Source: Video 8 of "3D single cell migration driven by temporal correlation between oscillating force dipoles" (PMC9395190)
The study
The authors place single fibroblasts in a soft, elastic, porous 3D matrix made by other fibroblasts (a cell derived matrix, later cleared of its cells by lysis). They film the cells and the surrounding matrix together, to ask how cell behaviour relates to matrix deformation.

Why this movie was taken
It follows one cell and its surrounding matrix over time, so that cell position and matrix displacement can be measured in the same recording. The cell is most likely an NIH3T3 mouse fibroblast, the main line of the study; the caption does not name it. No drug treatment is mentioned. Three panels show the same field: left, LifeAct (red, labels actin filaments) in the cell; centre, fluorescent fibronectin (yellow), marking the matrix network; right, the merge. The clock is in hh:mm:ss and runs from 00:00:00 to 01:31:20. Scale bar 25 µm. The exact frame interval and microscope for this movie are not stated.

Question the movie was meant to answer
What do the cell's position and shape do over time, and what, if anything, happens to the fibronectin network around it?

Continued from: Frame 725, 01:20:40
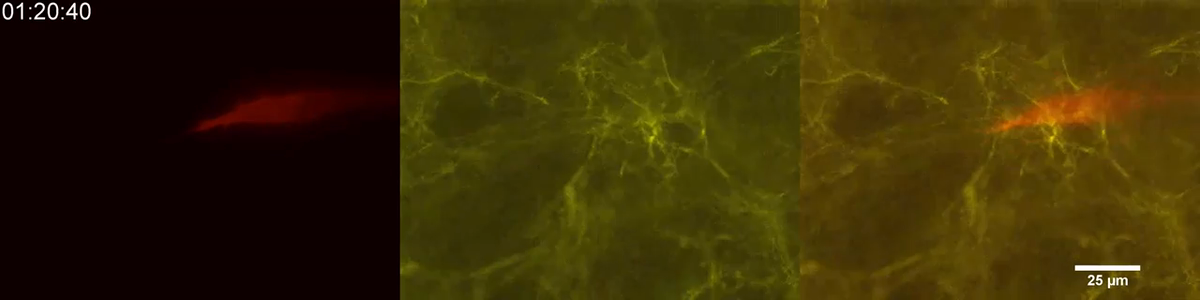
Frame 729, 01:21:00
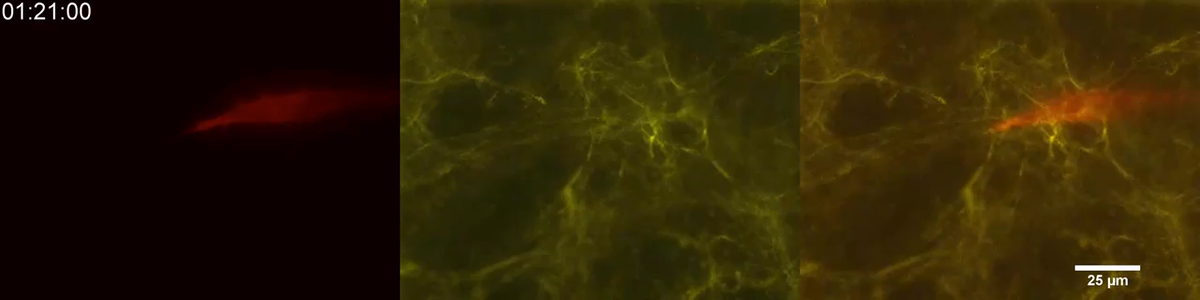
The fibroblast relaxes quickly just after withdrawing its left process. Over these 20 seconds the strands to the left and the free end of the fibre above them move about 1 µm outward, the strand below the body moves a similar distance the same way, and the knot beside the right fork and the fibre above it move nearly 1 µm the opposite way. Matrix on the two sides therefore moves apart by about 2 µm, much faster than in a slow pull, while the knot beneath the body between them hardly moves. This fits elastic recoil as myosin tension falls or as a loaded contact lets go; the movie does not tell these apart.

The short, LifeAct-bright cone stops retracting and shifts about 1 µm outward with the fibres, so it probably still grips them. The faint trace beyond the cone remains, consistent with a retraction fibre still attached at its far end. Fine fibronectin strands on the left return to focus, still running toward the cone, so the process has withdrawn along a network that remains in place. The body shows no resolvable advance in so short a time.

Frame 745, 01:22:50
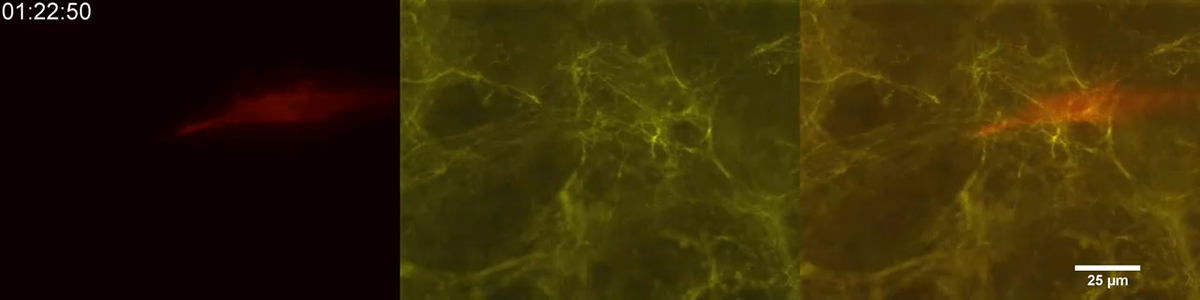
The fibroblast goes on relaxing, and its left process lengthens again as the matrix recoils. On the left, the strands move about 3 µm farther outward and the free end of the fibre above them about 2.4 µm; the strand below the body moves about 2 µm the same way and the cluster above about 1 µm. The knot beside the right fork and the fibre above it move about 1.5 µm the opposite way. This graded divergence argues against drift and fits easing myosin tension with elastic recoil, nearly complete by 01:22:50. The body dims and broadens at the same time.

The LifeAct-bright cone gains about 4–6 µm outward over the interval, becoming longer and thinner along the line of the earlier trace. It advances somewhat farther than the fibres, so recoil carries part of this movement and protrusion probably adds the rest; cytoplasm or new actin may be refilling the remnant of the old process, which probably kept some attachment.

The body moves at most 1–2 µm farther right although the matrix on its left has sprung back the other way. It therefore keeps the ground gained during the contraction instead of being carried back with the fibres.

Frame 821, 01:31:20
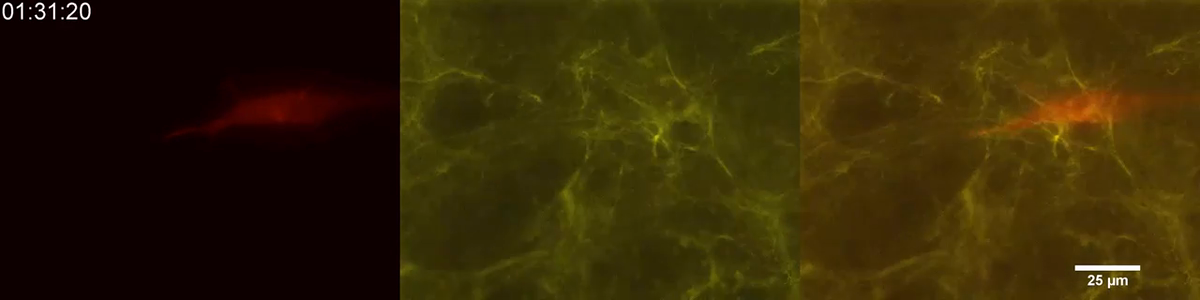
The fibroblast extends its left process again, holds it, and then starts another contraction as the recording ends. The tip gains roughly 7–8 µm, mostly by 01:25:30, as a thin LifeAct-positive process along existing fibronectin, and stays within 1–2 µm until about 01:29:40. The fibres finish recoiling by about 01:23:40 and then stay almost still for over five minutes, so this is probably actin-driven re-extension during low or balanced tension.

By 01:31:20 the tip has drawn back about 5 µm. The strands crossing beneath the process and below the body have moved inward by about 1 µm and the fibres beside the right fork about half a micrometre the opposite way, while the body compacts and brightens. Together these fit renewed myosin pull through integrins still gripping on both sides, although final blurring limits measurement. The tip outruns the strands, so it may be slipping or partly releasing.

Over the whole recording, inward matrix movement has alternated with recoil, yet the body has ended roughly 30–35 µm farther right while nearby fibres lie within a few micrometres of their original places. The left end has therefore acted as the net rear despite its repeated re-extensions, and the pulls have accompanied migration rather than replaced it.

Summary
One fibroblast repeatedly pulls on and releases an elastic fibronectin network while its body moves, stepwise, toward its right end. Actin polymerisation probably extends the processes, integrins probably grip fibronectin, and myosin II probably supplies the pull; only actin and matrix are labelled.

By 04:00 the left fork moved about 7 µm inward and nearby fibres about 5 µm, while right-side fibres moved about 2 µm the opposite way; the fibres recoiled by about 08:30. The right arms lengthened until 16:50. A slow two-sided contraction from about 23:00 preceded withdrawal of the left tail (26:00–35:00). The matrix relaxed (36:00–40:00) and the tail regrew about 20 µm (37:30–45:00). Three further contractions were tightest near 58:30, 01:07:50 and 01:18:50, with recoil at 59:40–01:03:40, 01:08:00–01:12:00 and 01:20:00–01:23:40. The left process retracted again around 01:19 and partly regrew; a last contraction was starting at the end.

Between the first and last frames the body moved roughly 30–35 µm right, beside the pore at the original right fork, while matrix landmarks ended within a few micrometres of their starting places. About half of this came at 26:00–39:00 and most of the rest after 58:00. The left end was therefore the net rear, despite its re-extensions.

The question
Largely answered. The fibroblast changes from a forked spindle (00:00:00) to a shortened, tapered cell (00:35:00), then alternates between compact and spread shapes while its body shifts right. Fibronectin on its two sides converges and recoils by about 1–5 µm per side. Convergence accompanies compaction and recoil accompanies spreading. In the clearest relaxations (from about 36:00, 01:08:00 and 01:20:00) the fibres start to recoil one to three minutes before the left process lengthens, so that regrowth does not start the recoil.

The last three full contractions are about 9–11 minutes apart, but earlier spacing is irregular, so a steady rhythm is not established. Forces are not measured. Focus softens late, and the right process reaches the field edge, so total cell length and the leading tip cannot be followed.

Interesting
1. The left process regrows along nearby fibres after withdrawing (37:30–45:00, 01:21:00–01:25:30). Residual adhesions or retraction fibres may preserve a track. The regrowth is clear; the track is a moderately supported guess. Image integrins and membrane, then cut the remnant by laser and see whether regrowth changes direction.

2. Both large withdrawals of the left process (28:00 and 01:18:10–01:19:50) come when the matrix is already drawn in, and both are followed by recoil: about 1 µm and brief the first time, several micrometres the second. Tension may break the rear adhesions and their loss may then relieve the matrix, or myosin may simply switch off. The order is fairly sure, the cause is not. Test with paxillin and myosin imaging alongside fibre tracking, and by cutting the rear during a contraction.

3. LifeAct brightens as the body compacts and dims as it spreads, closely following the matrix cycle. In the later cycles its total over the cell changes by only a few percent while cell area changes more, so packing and spreading of existing actin probably explain much of it, without excluding local assembly. Test by ratio imaging against a cytoplasmic volume marker with labelled myosin, before and after blebbistatin.

